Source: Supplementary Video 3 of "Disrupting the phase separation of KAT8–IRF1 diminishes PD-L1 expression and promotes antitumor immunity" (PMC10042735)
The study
The authors ask how the histone acetyltransferase KAT8 and the interferon-induced transcription factor IRF1 work together in human cancer cells to control the immune checkpoint gene PD-L1, and which parts of the two proteins matter.

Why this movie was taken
It tests the predicted disordered regions of the two proteins with an optogenetic assay. Live HEK293T cells carry IRF1 residues 115–325 fused to mCherry and Cry2, together with KAT8 residues 1–68 fused to mEGFP and Cry2. Cry2 is a plant protein that responds to blue light. Cells were illuminated with a 488 nm laser every 10 s and imaged every 10 s on a spinning disk confocal. This is the merged channel, a single panel; Videos 1 and 2 are the separate mCherry and mEGFP channels. The merge colours are not stated, but presumably mEGFP is green and mCherry red. The printed clock runs from 0 to about 5 min over 31 frames. No scale bar is given.

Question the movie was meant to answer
Does the distribution of the two tagged fragments in the cell change during blue light illumination, and if so how and when?

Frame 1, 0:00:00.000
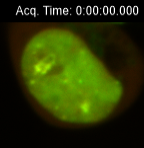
The system is a living HEK293T nucleus carrying two light-clusterable fragments. KAT8 normally acetylates histone H4, notably lysine 16, and IRF1 switches on interferon-responsive genes. Here KAT8 supplies only its disordered N-terminus, without the catalytic domain, and IRF1 lacks its N-terminal DNA-binding domain. The movie therefore probes self-association of the tails rather than acetylation or normal promoter binding. Blue light makes Cry2 oligomerise within seconds, and this reverses over minutes in the dark. Clustering raises the local valence of the attached tails, so weak multivalent contacts may drive them into condensates. Because both fragments carry Cry2, the two could also co-cluster through Cry2 alone.

At time zero both fragments are mostly dispersed through the nucleoplasm, and mCherry-IRF1 also leaves a weak cytoplasmic signal around the nucleus. The IRF1 piece probably retains nuclear-import sequence. Darker pockets, probably nucleoli, treat the two fragments differently: in the clearest one mEGFP-KAT8 falls to about two thirds of its nucleoplasmic level, while mCherry-IRF1 stays at about nine tenths. The baseline is not perfectly uniform: a bright, irregular patch beside that pocket and a second patch near the opposite end are enriched in both fragments, and there are a few small foci. These could reflect overexpression, binding to existing nuclear structures, or clustering by earlier light, so only new or growing foci will count as a response.

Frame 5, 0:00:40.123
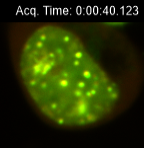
Light has pushed the fragments past their clustering threshold, and they are leaving the nucleoplasm for shared condensates. Many small foci appear within 10 s, as expected if Cry2 oligomerisation raises the tails' valence, and their number in this plane reaches about 25 by 0:30, after which they mainly brighten. By 0:40 the nucleoplasm between foci has lost nearly a fifth of both signals while the whole nucleus has lost less than a tenth, so bleaching alone cannot explain the dimming and the foci probably grow from the dispersed pool. At least one weak baseline focus seems to have acted as a seed, becoming one of the brightest.

Some foci join as they grow: two touching foci near the nuclear centre become one elongated body, then a round one, over about 20 s. That suggests liquid-like fusion, although movement through the focal plane could mimic it. Contact does not always lead to merger: a pair near the nuclear side touches at 0:20 and is clearly apart by 0:40. Most bright foci contain both IRF1 and KAT8 fragments; their slight offsets combine a constant shift between channels with droplet movement between exposures. The cytoplasm forms no clear foci, probably because its fragment concentration is too low. The older irregular patches persist. Cry2-driven co-clustering remains possible.

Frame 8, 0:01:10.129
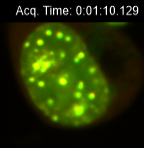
The condensates keep growing, through contact as well as probable uptake from the nucleoplasm. Two small neighbouring foci toward the narrower end are replaced within 10 s by one round, brighter body that stays single and holds at least as much of both fragments as the pair did. Another focus gains a bud and becomes elongated. The pair near the nuclear side, which had touched and parted earlier, drifts back into contact but is still two bodies, so only the first looks like completed, liquid-like fusion. The central condensate keeps brightening in both fragments, and foci near the opposite pole sharpen.

The mCherry–mEGFP offset within a droplet varies from frame to frame around a constant shift, which supports motion between exposures over stable IRF1 and KAT8 layers. The older patches also brighten, and the one toward the narrower end becomes more compact, so they probably recruit light-activated fragments too.

The nucleus is also moving: its whole array of patches and foci turns by about 5° in 30 s, and its side corner retracts into a smoother oval. Some foci therefore probably leave or enter the focal plane, and the fading of one bright focus near that edge need not mean dissolution.

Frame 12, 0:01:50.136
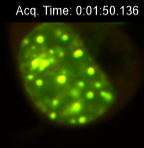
The condensates keep enlarging by droplet fusion at differing speeds and probably also by continued uptake, because the central condensate brightens further without a visible partner. Near one pole, two condensates approach, touch and become one larger round body within about 20 s, which stays single and keeps most of the pair's signal. The pair resting in contact along the nuclear side keeps two lobes for another 30 s, then becomes one oval body whose signal matches the two lobes together. Coalescence and partial rounding support viscous, liquid-like behaviour. The delay may reflect high viscosity, or lobes at slightly different depths that were not yet truly joined. The number of foci in this plane does not fall, so these mergers are selective events rather than a general loss of small droplets.

The budded focus rounds up but ends smaller and dimmer, so bud absorption is unproven. A faint focus near the nuclear edge brightens abruptly within 10 s while a neighbouring one blurs, so both probably moved through the focal plane. The nuclear side bulges outward again, so its earlier smoothing was transient.

The older patch among the pockets stays irregular while droplets round up, probably because it is held on a nuclear structure or is less fluid. The cytoplasm still forms no clear foci.

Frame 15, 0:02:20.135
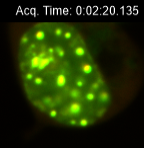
The condensates are now mostly relaxing and rearranging, with few convincing new ones. The body formed by the slow merger along the nuclear side becomes rounder within about 10 s and stays round, which suggests that surface tension is pulling its IRF1 and KAT8 fragments into the shape of a viscous liquid. The older patch away from the pockets is also losing its tail and rounding up, so its material now seems partly mobile. The patch among the pockets remains irregular, consistent with tethering or lower fluidity.

The central condensate stays round until 2:10, then is elongated in both fragments at 2:20. It has probably met another droplet, perhaps from outside the focal plane, but completed fusion is not shown.

The touching pair at the nuclear corner appears as one focus by 2:00, then blurs as that corner retracts. Focus drift could therefore mimic this merger, and could also explain foci fading or sharpening elsewhere. Still, no clear cytoplasmic foci form.

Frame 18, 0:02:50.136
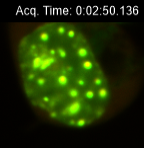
The central condensate returns to a round shape: its elongated body shortens stepwise over about 30 s and is nearly round by 2:50, with both fragments still inside. Surface tension rounding a viscous body after a merger would look like this, but fusion stays unproven. The extra signal seen while it was elongated is gone by 2:50, although several other droplets dim at the same time and focus may contribute. A second droplet that briefly overlapped it and then left the plane fits equally well.

The older patch away from the pockets becomes oblique and elongated again after 2:30, so its earlier rounding was not lasting and is weak evidence for mobile material. The patch among the pockets loses its fine projections but keeps two elongated lobes, still consistent with tethering or slow flow.

Foci near one nuclear corner sharpen by 2:30, the blurred corner body among them becoming a large bright condensate, while several along the opposite side fade and the outline shifts. The nucleus has probably tilted or deformed through the focal plane, so these are not convincing births or dissolutions. Well-separated droplets mostly persist without merging, as expected once close neighbours have fused and if chromatin resists their movement.

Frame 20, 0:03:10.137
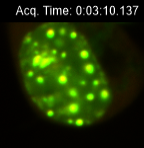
The condensates are now mostly being carried along as the nucleus turns, with no clear new fusion. Foci around the periphery shift in the same rotational sense while the central condensate hardly moves, so the nucleus has probably rotated slightly, taking its chromatin and droplets with it. One large condensate near a pole moves farther than its neighbours and closes on one of them, so it may also have local mobility, but the two stay separate.

The small elongated body beside the pocket-rich region loses its second lobe by 3:00, leaving a round but smaller focus. Fusion should not shrink it, so the lobe probably moved away or out of focus. Several small foci along one side sharpen while others fade, again fitting motion through the focal plane.

The older patch away from the pockets becomes compact and nearly round again, keeping a faint tail. This second rounding leaves open either partly fluid material or a changing view of a fixed shape. The patch among the pockets keeps its two lobes, and both fragments remain together in the large condensates.

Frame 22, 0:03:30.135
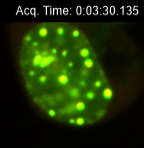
The large condensates are moving by themselves as well as with the nucleus, and contact alone is not enough to merge them. Along one side, one moves quickly toward its neighbour by 3:20, and the pair then stays close, still as two round bodies, at 3:30. A thin layer of nucleoplasm or chromatin, or a difference in depth, probably keeps them apart. Near the pole, another large condensate travels away from its neighbours, so not all motion is rotation. The mCherry-IRF1 signal leads mEGFP-KAT8 in the direction of travel at 3:20, which supports motion between exposures.

The condensate at the nuclear corner brightens by more than half in both fragments within 20 s and becomes the brightest in the nucleus, with no partner seen. It may have moved into focus or met a droplet from another depth; uptake alone would probably be slower.

The older patch away from the pockets lengthens, then resolves into a round body rich in both fragments beside a faint, elongated remnant. The remnant holds IRF1 and KAT8 in about the same proportion as the droplet, so the two have not sorted the fragments between them. The droplet may have detached or slid off an overlapping patch, so my earlier reading of the patch itself rounding is doubtful. The patch among the pockets keeps two lobes. Small foci sharpening or fading elsewhere probably reflect focus.

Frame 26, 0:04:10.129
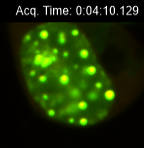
The condensates keep meeting and parting without always merging, which shows that proximity alone does not commit them to fusion. The close pair along the nuclear side separates by 3:40: one droplet moves away and comes to rest against a faint, blurred focus, and both droplets stay round. They were therefore probably never joined, whether kept apart by chromatin or by depth.

Near the pole, a second focus sharpens beside an existing one by 3:50, touches it by 4:00, and the two form a two-lobed body at 4:10. It probably rose from a blurred spot seen there earlier, and fusion has not been completed.

The corner condensate brightens a little more by 3:40, then holds as the largest, round body. The central condensate stretches at 3:50–4:00 and is nearly round again at 4:10. Motion during exposure or a brief deformation could explain this, so it is weak evidence of a merger. The patch among the pockets keeps its lobes, but a small bud becomes distinct at the tip of one lobe by 4:00, suggesting slow rearrangement or tilt. Other foci that fade or sharpen probably changed depth.

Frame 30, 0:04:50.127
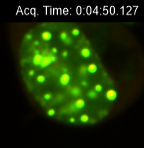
Encounters between condensates are still reversible, and the pair near the pole shows how depth can imitate fusion. Its two lobes look like one oval body at 4:20–4:30, but two distinct foci lie side by side at 4:40, and by 4:50 one is sharp and the other blurred. They were probably droplets circling or overlapping at different depths. Looking single for 10–20 s is therefore not proof of fusion, which weakens my earlier calls based on brief persistence; the long-lasting mergers are safer.

The central condensate is round until 4:30, then elongated in both fragments at 4:40 and 4:50. Because this persists, another droplet may be joining from above or below, but no partner is seen and rounding has not followed.

Along the nuclear side, the droplet resting against a blurred focus moves clear of it and stays round. The patch among the pockets keeps its lobes and bud, again suggesting tethering or slow flow. The large droplets persist with both fragments, and the cytoplasm remains without clear foci.

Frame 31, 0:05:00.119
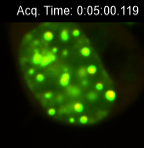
At the end of the movie the central condensate looks like two droplets docked or overlapping, not one body relaxing. It is longer than at 4:50 and has a slight waist, with IRF1 and KAT8 fragments in both lobes. A partner probably came in from another depth, but whether they have fused is unresolved.

Near one pole, a small focus and its blurred neighbour now appear as one elongated body, again possibly only overlap. The droplet beside the faint, elongated remnant shifts along it and stays round, while the remnant fades and does not follow, which supports their being separate structures. The patch among the pockets keeps its lobes.

Over five minutes, then, blue light moved both nuclear fragments from a mostly dispersed state into shared foci within tens of seconds. The foci then brightened, some merged, and their share of each fragment in this plane kept rising, to roughly a fifth of the IRF1 signal and a third of the KAT8 signal. Some mergers look liquid-like. Without a Cry2-only control or dark recovery here, the tails' own contribution and reversibility remain untested.

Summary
KAT8's N-terminal tail and IRF1's 115–325 fragment are each fused to Cry2, which oligomerises in blue light and raises the tails' local valence. At 0:00 both fragments are mostly dispersed in the nucleus, apart from two irregular patches and a few small foci; mCherry-IRF1 also leaves a weak cytoplasmic signal. Many foci appear within 10 s, and by 0:30 about 25 are in view. Their number then stays nearly constant while they brighten, so most growth probably comes from the dispersed pool. Between about 0:20 and 2:00 some neighbours touch, become single bodies and round up, as viscous liquids would, although depth changes can imitate this. The nucleus turns by roughly 15° by 3:10, fastest from 0:30 to 1:10, and carries its droplets along. Later, several close encounters end without fusion, and a corner condensate brightens abruptly from 3:10 to 3:40 to become the largest. At 5:00 large droplets containing both fragments persist, and the central condensate has two lobes whose fusion is unresolved. The cytoplasm never forms clear foci.

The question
Yes, the distribution changes: both nuclear fragments move from a mostly dispersed state into shared, mostly round condensates. Comparing 0:00 with 0:10–0:40 shows this clearly. The share of signal in foci and patches rises from about 1% to 7% for IRF1 and 3% to 13% for KAT8 by 0:40, and to about 21% and 35% by 5:00. How it happens is answered only partly. Total nuclear mEGFP-KAT8 stays nearly constant while its nucleoplasm dims by over a third, which supports redistribution. mCherry-IRF1 also loses about 40% of its total nuclear signal, probably by bleaching, so its dimming alone is weaker evidence. The slow side merger, which keeps its combined signal and rounds by 2:00, supports liquid-like fusion, but the separating pair at 4:40 shows that overlap can mimic fusion. In other cells mCherry–Cry2 alone stayed largely diffuse (PMC13604679), although short extensions of Cry2 can greatly increase its clustering (PMC5482817). This movie has no Cry2-only control, unlit cell or dark recovery, so it does not show that the tails drive condensation or bind each other.

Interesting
1. The patch beside the probable nucleoli brightens but stays lobed while droplets round up. The fragments may be held on a nuclear structure or in less fluid material. I am confident of the persistence, not the cause. Nucleolar and speckle markers, plus FRAP of patch and droplets, would test this.

2. The clearest probable nucleolus admits the IRF1 fragment more readily than the KAT8 tail: at 0:00 it holds about 0.9 of the nucleoplasmic IRF1 level but 0.65 of KAT8. As the nucleoplasm empties, this pocket comes to look richer in IRF1 than its surroundings, so its IRF1 may be less available to the condensates. I am fairly confident of the difference, less of the cause, because haze from the nearby patch contributes. A nucleolar marker, z-stacks and single-fragment cells would help.

3. The weak cytoplasmic mCherry-IRF1 signal falls by roughly a third to a half by 5:00. Nuclear condensates acting as a sink would be expected to hold or raise the nuclear total, but that falls by about 40% too, so bleaching is the likelier cause. Moderate confidence. A cell imaged for mCherry without blue light, with bleach-corrected whole-cell volumes, would show whether any import remains to be explained.

